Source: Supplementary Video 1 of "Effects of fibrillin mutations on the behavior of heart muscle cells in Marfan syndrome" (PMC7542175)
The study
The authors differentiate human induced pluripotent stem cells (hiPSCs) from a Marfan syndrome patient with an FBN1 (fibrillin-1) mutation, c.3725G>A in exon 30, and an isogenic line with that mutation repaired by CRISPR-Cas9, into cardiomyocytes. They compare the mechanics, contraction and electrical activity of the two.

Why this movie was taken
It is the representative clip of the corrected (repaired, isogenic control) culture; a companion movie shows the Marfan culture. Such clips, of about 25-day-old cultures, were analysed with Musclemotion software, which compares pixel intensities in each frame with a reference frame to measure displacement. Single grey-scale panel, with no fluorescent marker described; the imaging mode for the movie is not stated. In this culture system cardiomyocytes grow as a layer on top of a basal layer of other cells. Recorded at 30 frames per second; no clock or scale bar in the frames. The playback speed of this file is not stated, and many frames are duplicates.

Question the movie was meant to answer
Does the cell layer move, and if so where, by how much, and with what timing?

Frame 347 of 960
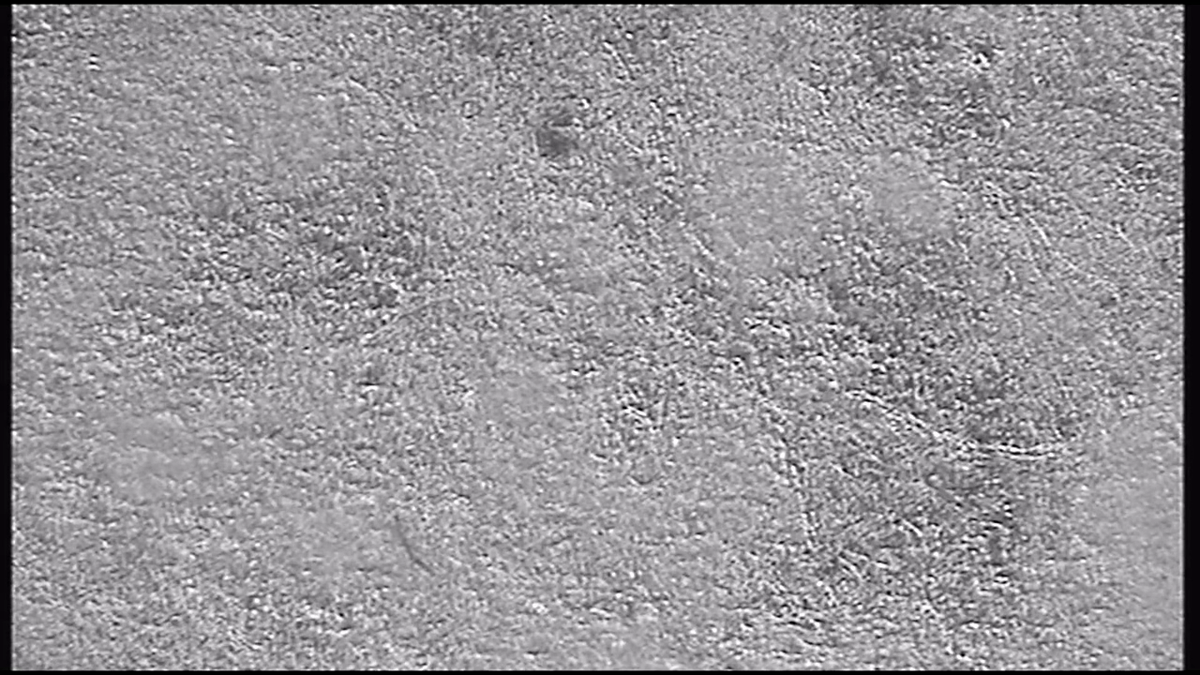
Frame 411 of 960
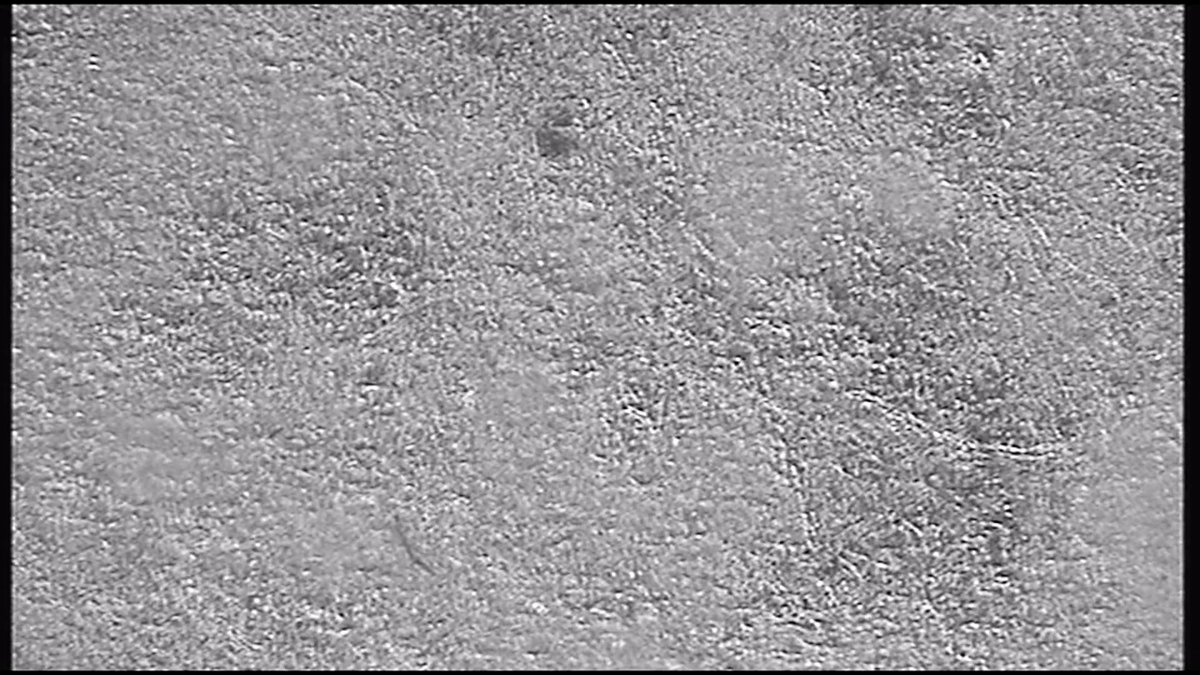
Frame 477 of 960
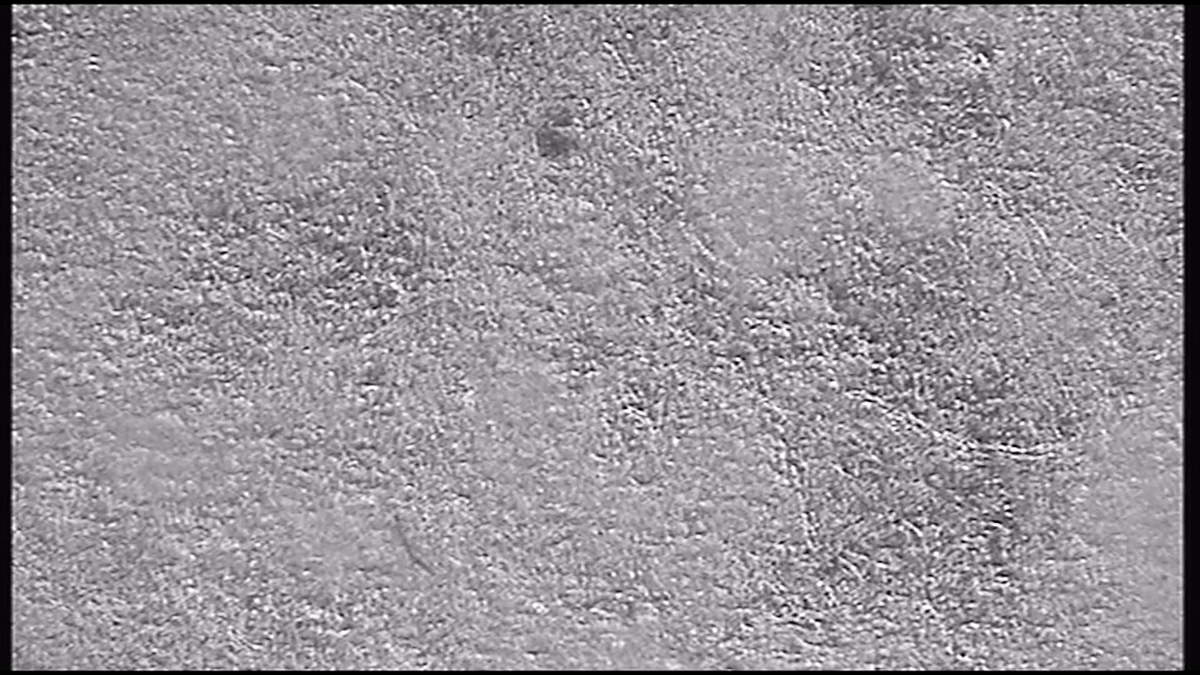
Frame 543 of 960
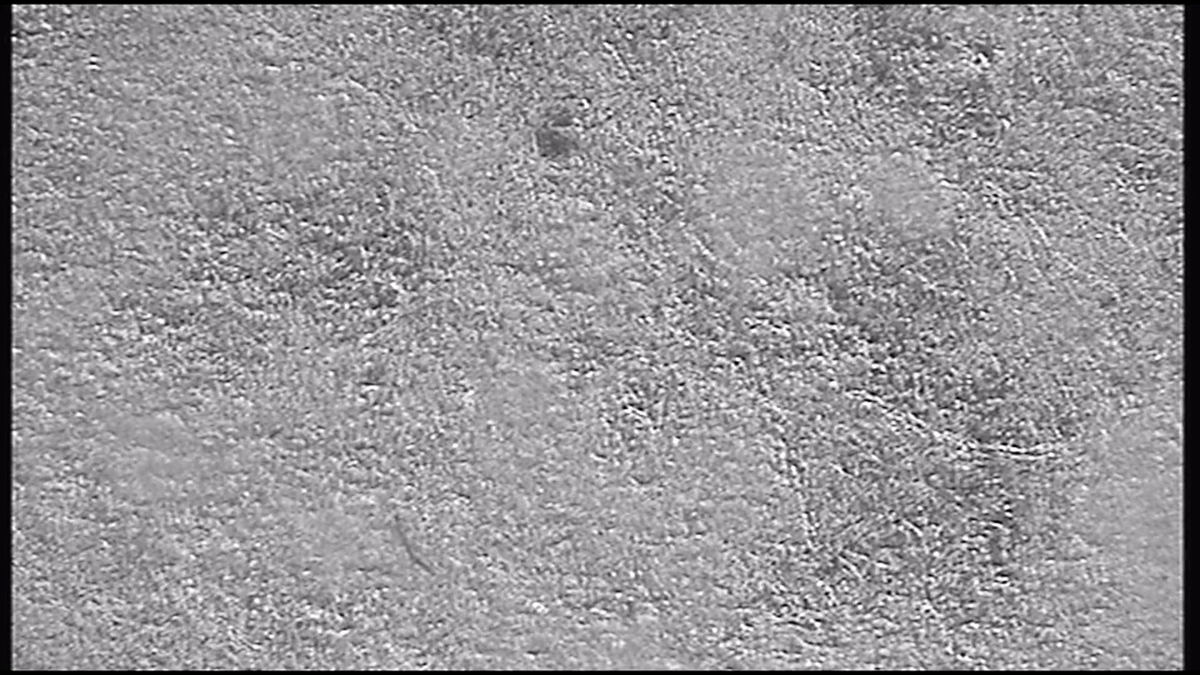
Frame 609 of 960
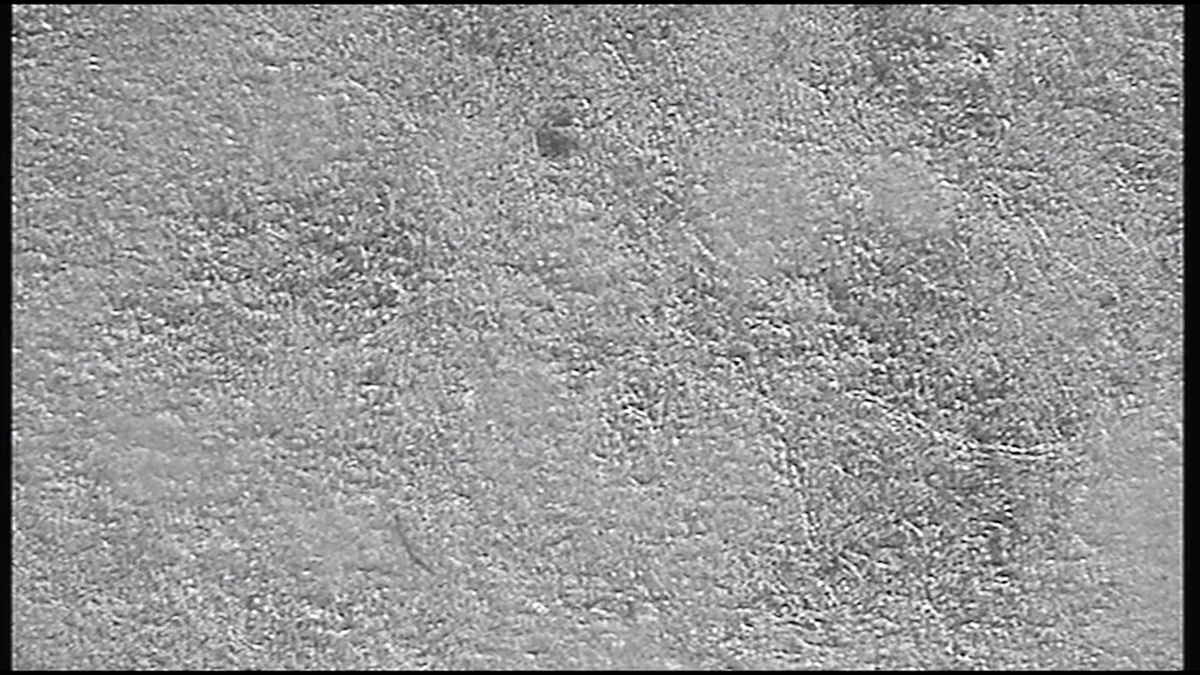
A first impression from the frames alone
One patch is first pulled toward the dense region, then moves the opposite way about 0.07 second late. Seen (measured in the notes): its main displacement follows the rest of the sheet by about two frames in beat after beat, and cells beside the dense region reverse direction during the beat. Inference: the early tissue stretches this patch before its own cells shorten, a small-scale version of the early stretch and late shortening of dyssynchronous heart muscle. That could mark a zone of slow conduction, few gap junctions or a non-muscle barrier along the strands. With many duplicated frames, the delay may be only one unique exposure. The reversal of direction is therefore stronger evidence than the delay, though inertia-free viscoelastic rebound or a late-contracting area outside the field could also produce it.

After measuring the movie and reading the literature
Heart-cell patch reverses direction but shortens on time
In 14 of 14 beats a small patch of one heart-cell sheet moves one way and then the other, yet the patch as a whole begins to shrink together with its neighbours, so it looks tugged to and fro and not late to contract, although part of it is briefly stretched along one axis.

The first reader saw a patch beyond the fine strands move towards the dense region and then, slightly late, the opposite way. The motion is real. The patch was only described in words; I place it just below the bright strands at right. The 14 beats were sampled at different phases and overlay into one finely timed beat. The patch goes about 0.7 px towards the dense region at 1.3 frames and 0.6 px the other way at 6.7 frames, in 14 of 14 beats, against resting noise near 0.01 px. The sheet peaks at 3.2 frames, so the second peak lags by about 0.12 s.

One result favours the reader. Along a roughly horizontal axis, 5 of 24 positions in the patch, all at its right side, are stretched by about 0.5% early and shortened by up to 0.7% late. A small, one-axis version of the proposed sequence is therefore not excluded.

The rest is against it. Seen as area, the patch shrinks from the start in 14 of 14 beats at eight of nine position/fit combinations and 13 of 14 at the other. Its half-rise is within 0.16 frame (about 5 ms) of the dense edge and strand band. In area strain, 0 of 576 positions in the right half and 0 of 882 over the sheet, 676 of them testable, go from early stretch to late shortening. Injected strains down to 0.5% were recovered with the right sign. The right side is thus stretched along one axis while it already shortens along the other.

The best reading, inferred, is a tug-of-war. Zones shortening by 5-6% surround a patch shortening by 2.2%, a band at the strands is stretched throughout, and regions start together but relax at different times. A nearly uniform shift of the field adds to this; removing the median shift cuts reversing tiles from 144 of 1106 to 19 of 1098. Its source, outside tissue or plate motion, is untested.

In the Marfan movie 880 of 940 tiles reverse, so reversal is not specific to this patch. There the median shift does not explain it (346 of 401 still reverse), and too little strain (51 of 882 positions) makes the strain test weak.

The paper's Fig. 4 plots amplitude only. Cardiomyocyte bands on a basal layer presumed non-contracting make stretched zones expected. Multi-phase local motion despite uniform action potentials on rigid dishes is in print (PMC9299844). This is probably an ordinary mechanical effect; conduction was not measured.

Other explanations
The favoured explanation and rivals 1, 3, 4 and 5 share the 100%; rival 2 is a version of the favoured one.
1. Early stretch before the patch's own late shortening (slow conduction, poor coupling; the first reader's idea), about 12%, most plausibly only at the patch's right side. For: one-axis early stretch then late shortening at 5 of 24 patch positions. Against: area strain negative early in 14/14 or 13/14 beats; half-rise within 0.16 frame of neighbours; 0 of 576 and 0 of 882 positions show it in area strain.
2. Contracting tissue outside the field as the main pull (about half of the 75%). For: second mode nearly uniform; subtracting the median shift cuts reversing tiles from 144 to 19. Against: unseen; in the Marfan movie subtraction leaves 346 of 401 measurable tiles reversing.
3. Beat-locked movement of stage, plate or focus, about 8%. For: a uniform component exists; the dark spot moves with the texture and is no fixed reference. Against: motions differ several-fold and in direction.
4. Duplicate frames, rolling shutter or tracking noise, about 2%. Against: 14 beats collapse onto one curve; patch resting noise about 0.01 px.
5. Viscoelastic rebound alone, about 3%. Against: the opposite displacement peaks at 6.7 frames while surrounding regions are still strained.

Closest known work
PMC9299844 (opened by keyword), the nearest: hiPSC-cardiomyocyte monolayers on rigid glass or plastic show motion with one, two or more peaks at different places (~100 µm grid) in one sheet despite uniform action potentials; detached and hydrogel cultures do not. Their model has stronger cells shortening and weaker neighbours stretched. Same: multi-phase local motion on a stiff dish explained by mechanical interaction. Differs: they measure Musclemotion profiles; here direction and strain sign are measured in one field, without electrical data.
PMC7511828 (opened by keyword): order of mechanical contraction need not follow electrical order; the central area may be passively stretched. No strain-sign test of a reversing patch in the passages read.
PMC6895104 (opened by keyword): compression at the contraction centre, tensile strain on either side. No direction reversal in the passages read.
PMC10716988 (search abstract only): early shortening then systolic rebound stretch in dyssynchronous ventricles; related to, but not the same as, the sequence proposed.
Left as new: only the strain-sign reading of one reversing patch.

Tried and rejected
Frame-difference curves: beats but no direction. Time-to-peak and half-rise maps of displacement: show apparently late zones (upper right, below the strands), but mix in translation; replaced by strain timing. Dark spot as stationary reference: moves with the tissue. Median-shift subtraction in the Marfan movie: 346 of 401 tiles still reverse, so a uniform shift does not explain that movie. Area strain alone as the test: insufficient, since direction-resolved strain shows one-axis stretch it hides. Opposite order, shortening then stretch: 20 of 882 at 0.3% and 3 at 0.5% in area strain, 3 of 576, 42 of 680 and 29 of 576 along some direction. Outer margins (about 80-100 px), including most of the upper-right and top-edge reversals, are not covered by the strain maps. Fit windows are about as large as the patch or larger, so strain there is blurred with its surroundings; smaller fits are noisier.

